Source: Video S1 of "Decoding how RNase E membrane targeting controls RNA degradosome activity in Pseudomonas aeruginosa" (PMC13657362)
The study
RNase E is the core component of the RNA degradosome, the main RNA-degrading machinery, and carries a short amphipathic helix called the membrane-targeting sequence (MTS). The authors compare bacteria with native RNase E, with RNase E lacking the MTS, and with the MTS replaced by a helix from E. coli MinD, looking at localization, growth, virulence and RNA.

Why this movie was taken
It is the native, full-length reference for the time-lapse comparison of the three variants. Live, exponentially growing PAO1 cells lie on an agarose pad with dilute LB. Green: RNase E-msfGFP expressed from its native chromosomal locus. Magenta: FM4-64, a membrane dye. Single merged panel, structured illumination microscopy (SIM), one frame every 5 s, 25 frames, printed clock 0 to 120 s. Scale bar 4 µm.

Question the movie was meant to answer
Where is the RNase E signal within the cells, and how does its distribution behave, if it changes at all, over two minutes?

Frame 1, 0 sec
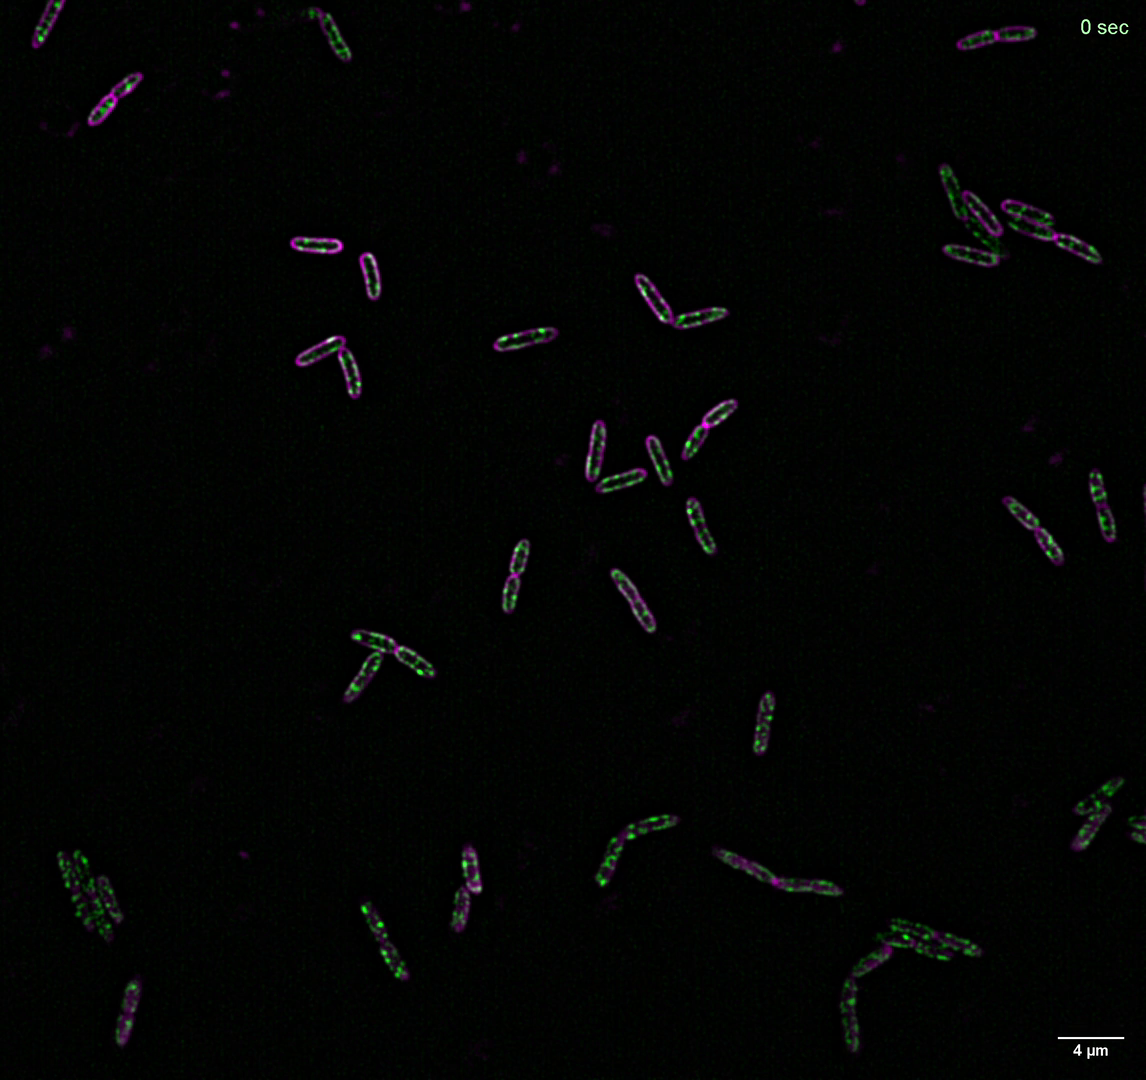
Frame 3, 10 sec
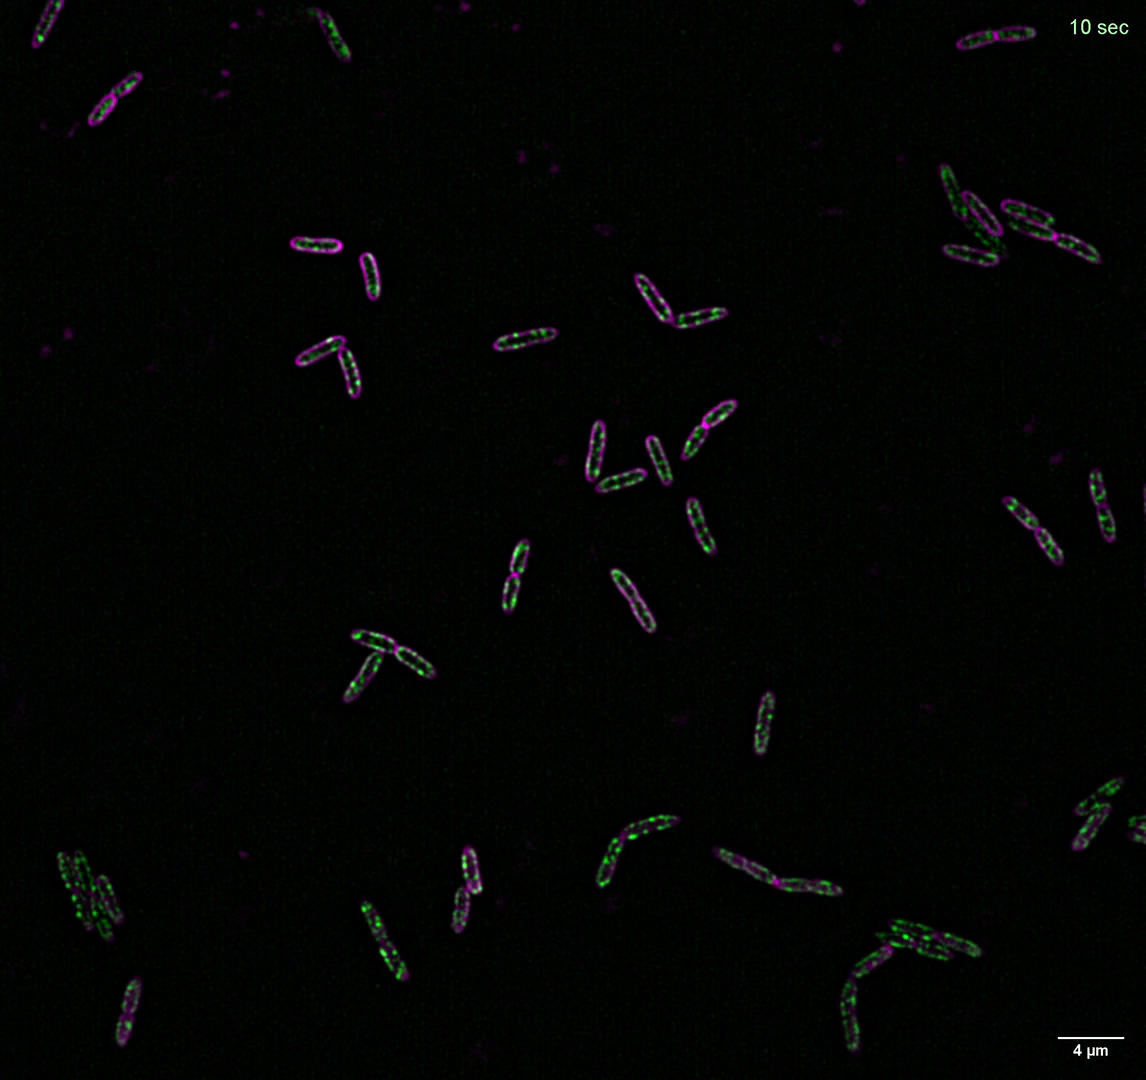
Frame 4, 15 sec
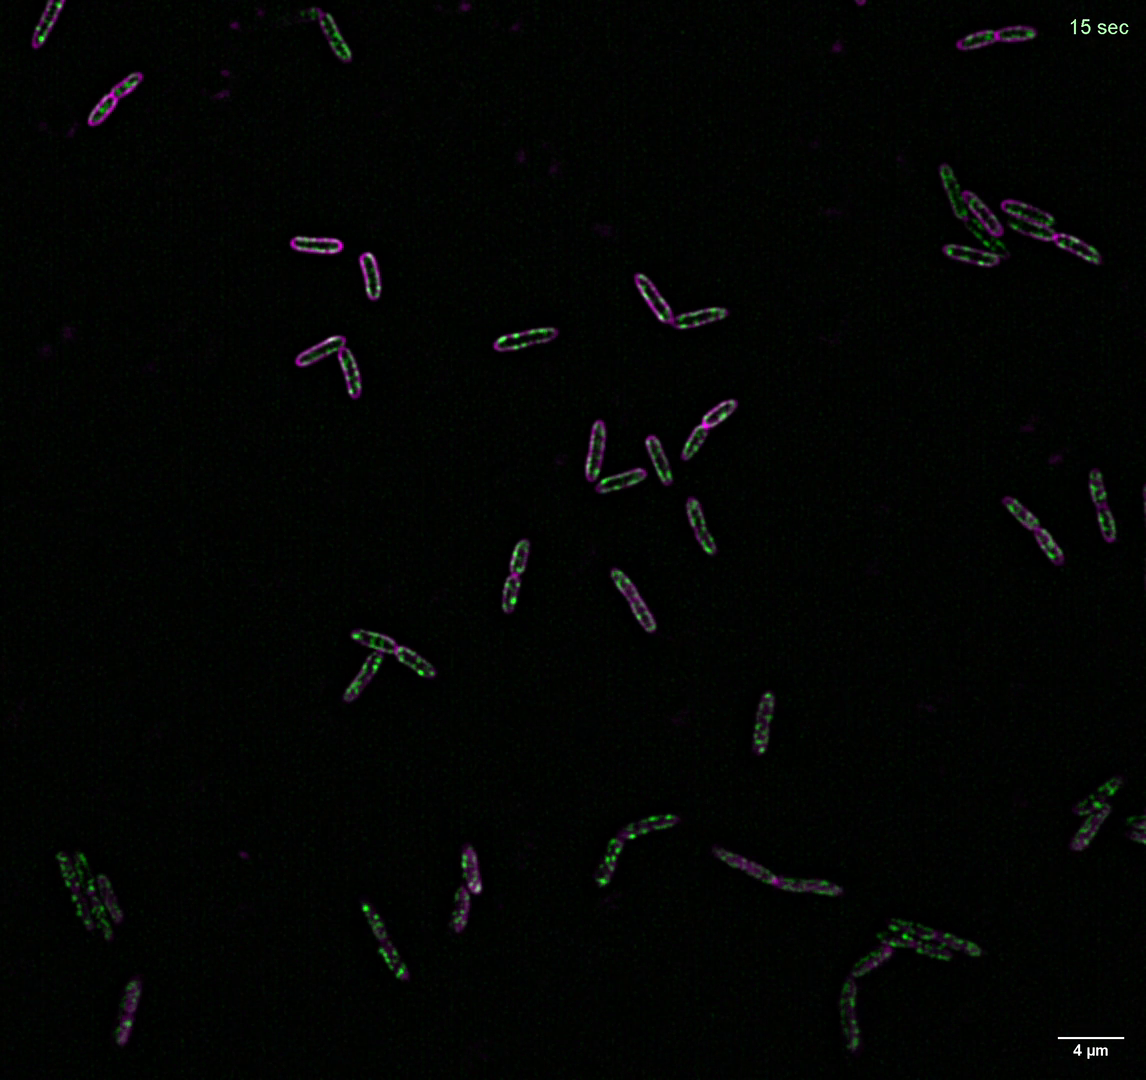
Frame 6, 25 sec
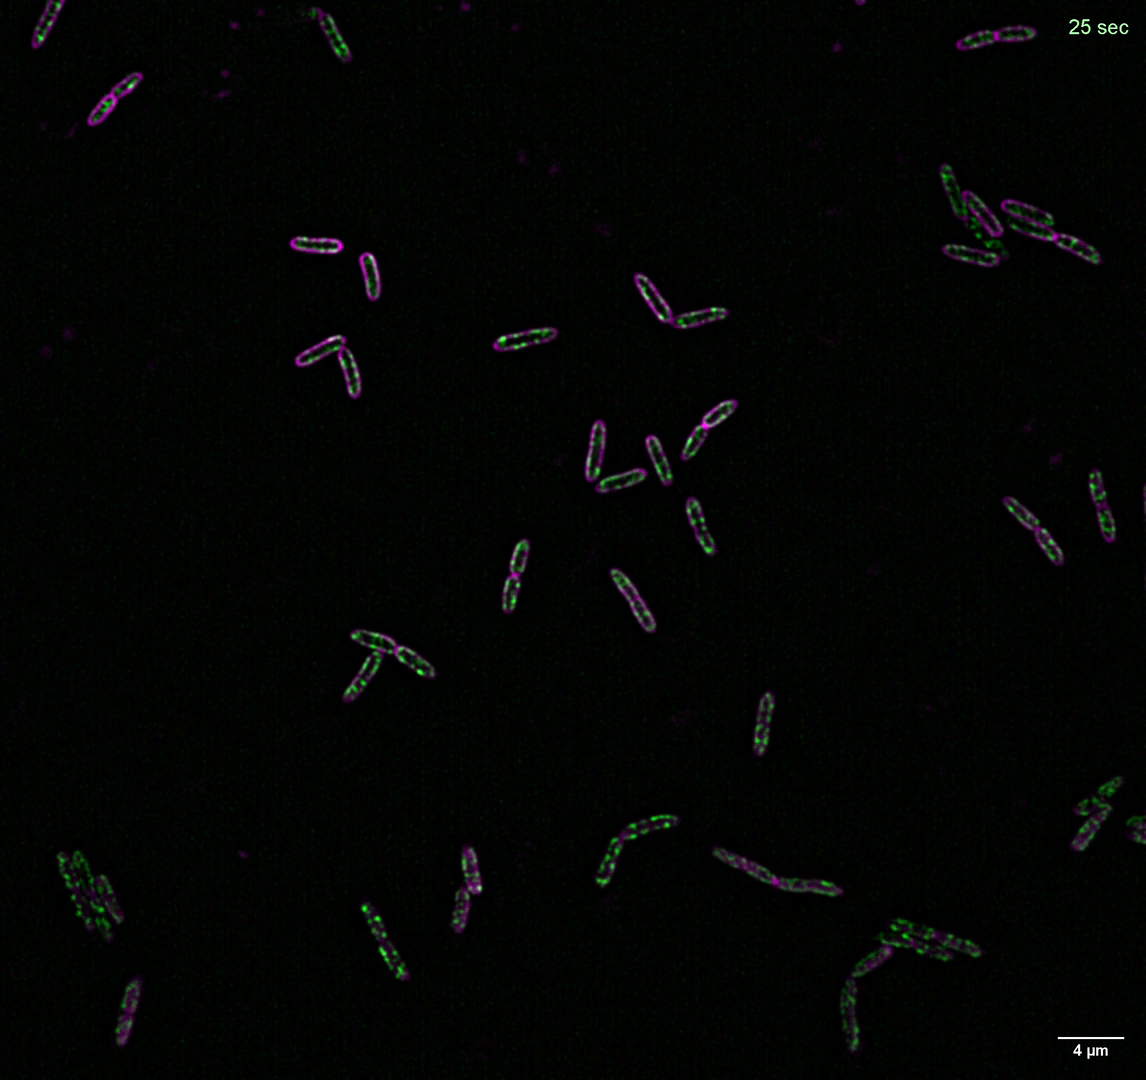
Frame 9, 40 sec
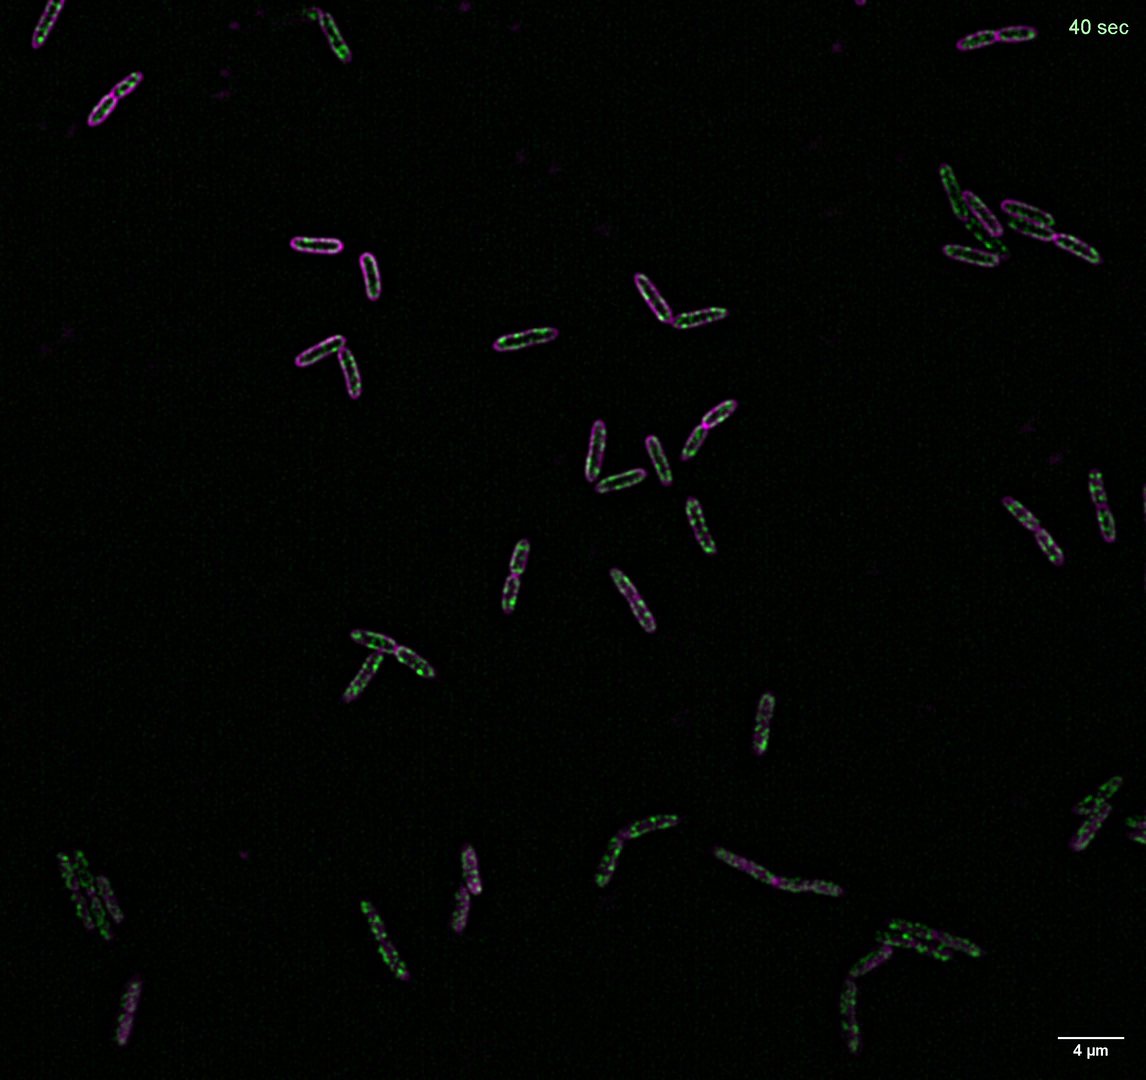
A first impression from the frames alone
The membrane anchor may keep RNase E clusters changeable rather than fixed. Seen here: with native RNase E, many foci form and fade at the membrane in 5-10 s. The notes record that foci of the variant lacking the MTS largely stay in place for a minute in the companion movie, which is not shown here. One might expect an anchor to slow a protein and its loss to free it. Inference: anchoring may spread RNase E over a two-dimensional surface away from the RNA-rich interior, so clusters stay small and short-lived, while unanchored enzyme could condense into larger or nucleoid-trapped assemblies. The anchor would then limit condensation as well as set location.

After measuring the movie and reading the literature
Losing its membrane anchor freezes RNase E clusters
In live Pseudomonas, clusters of the RNA-cutting enzyme RNase E rearrange within seconds to a minute when the enzyme has its membrane anchor but mostly stay put for two minutes without it, a contrast the authors themselves report.

RNase E is the scaffold of the RNA-degrading machinery. The first reader noted that anchored RNase E foci change within seconds while anchor-less foci reportedly stay put, and proposed that the anchor limits condensation. Why foci stall cannot be tested here: no photobleaching, molecule tracking or nucleoid label. The contrast itself can, and I measured all three movies alike.

The contrast is real. Of foci seen in frame 1, 21 of 360 native ones lasted unbroken for 60 s, against 229 of 299 without the anchor and 16 of 141 with the MinD helix. At every lag, 30 of 30 anchor-less cells or clumps kept their pattern better than the best of 28 native ones. The membrane dye stays correlated and drift was corrected. Synthetic noise lowers correlation equally at all lags, while native patterns keep decaying from 5 to 60 s in 28 of 28 objects; noise may still add to the loss in the first 5 s. Some native sites also stay occupied above chance for two minutes, so 'form and fade in 5-10 s' is too strong for all foci. There is one field per strain.

The mechanism is only partly supported. More displayed signal sits in foci without the anchor (0.45 against 0.17), consistent with stronger condensation. Against the reader's version, isolated anchor-less foci are narrower (227/288 nm against 273/455 nm), and foci beside the outline are at least as static as interior ones. Interior trapping is therefore not needed, though projection hides depth. In the MinD movie 9 of 10 very bright foci are static while dimmer ones change, but native bright foci mostly do not last (4 of 16), so brightness alone is no rule. Two-dimensional spreading stays an inference; altered RNA substrates are a serious rival.

The source paper already makes the main finding: anchor-less foci severely stalled for 120 s, native foci seeming to dissolve and reassemble within 5 s, MinDα intermediate. It also reports the reader's rifampicin test (anchor-less images in Figure S3D) and similar protein levels (Figure S2, a check, in Strep-tagged strains). It concludes that anchor loss alters the physical properties and dynamics of the assemblies, and contrasts E. coli, where anchor loss abolishes foci. Main figures could not be viewed.

Short-lived anchored foci were known in E. coli and for B. subtilis RNase Y; unrecovering RNase E foci occur in E. coli lacking Min. What remains new is numerical: lifetimes and a location comparison. Sound observation, low novelty.

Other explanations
1. Noise or reconstruction makes native foci flicker; as main cause 0.07. Against: synthetic noise gives a flat loss, native decays with lag in 28/28 objects; dim MTS-less foci (2-2.5x mean) persist 0.89 at 5 s while brighter native foci (4-6x) persist 0.75; static bright and changing dim foci share frames in the MinD movie. For: it may contribute to the first 5 s; raw photons and display scaling are unknown; motion during SIM exposure may distort texture.

2. msfGFP or misfolded aggregates, 0.05. Against: reported rifampicin dissolution and PNPase/RhlB co-localisation; Figure S3D shows MTS-less cells smooth after rifampicin.

3. Different expression, 0.05. Against: similar Western bands (Figure S2), though in Strep-tagged strains.

4. Nucleoid or bulk-cytoplasm trapping as main reason, 0.15. Against: outline-adjacent foci equally static. For: no nucleoid label; projection limits depth.

5. Altered RNA substrate or turnover prolongs foci, with the anchor acting indirectly, 0.3. Consistent with stabilised membrane-protein transcripts; untestable here.

6. Native foci move laterally rather than dissolve, 0.4 as a contributor (not exclusive of the others). Figure 3 legend itself lists 'form, dissolve, or diffuse laterally'.

7. Deletion covers residues 552-573, the MTS plus a few downstream residues, so an effect not due to anchoring is possible, 0.1. Against: MinD helix at the same site rescues most dynamics.

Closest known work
Nearest: PMC13657362 (source, opened): same strains, movies, contrast and conclusion. Left as new: only numbers (lifetimes, counts) and the outline-distance comparison.

PMC4372235 (opened, passages): E. coli RNase E forms short-lived, rifampicin-sensitive membrane foci. Same for native; no static MTS-less foci in passages read.

PMC8546579 (opened, passages): E. coli puncta are small, short-lived and polyribosome-dependent, and distinguished from large cytoplasmic foci of Caulobacter RNase E. Close to the reader's contrast, but across species.

PMC12594526 (opened, passages): E. coli RNase E without the MTS is cytoplasmic, with possible nucleoid exclusion. The source paper cites E. coli work in which MTS loss abolishes foci and raises diffusion: opposite outcome.

PMC11964227 (opened, passages): P. aeruginosa foci need RNA-binding regions; scaffold truncations impair foci.

PMC10897333 (opened, passages): E. coli lacking Min shows no FRAP recovery of RNase E foci; similar stalling, different cause.

PMC7029143 (opened, passages): B. subtilis RNase Y forms short-lived membrane foci and is uniformly cytoplasmic without its membrane domain.

PMC13256346 (abstract opening only): theory of membrane tethers and condensates.

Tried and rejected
Whole-cell raw green correlation set aside because cell outline inflates it (native 0.853 at 5 s). Drift measured, corrected and rejected as cause. Bleaching rejected: native mean green 4.20 to 4.33. Noise rejected as main cause by the degradation test, but not excluded for the first 5 s. First location-matched script failed numerically and was rerun. 'Static because interior' not supported. 'Anchored foci are smaller' not supported by width. A pure brightness threshold not supported.

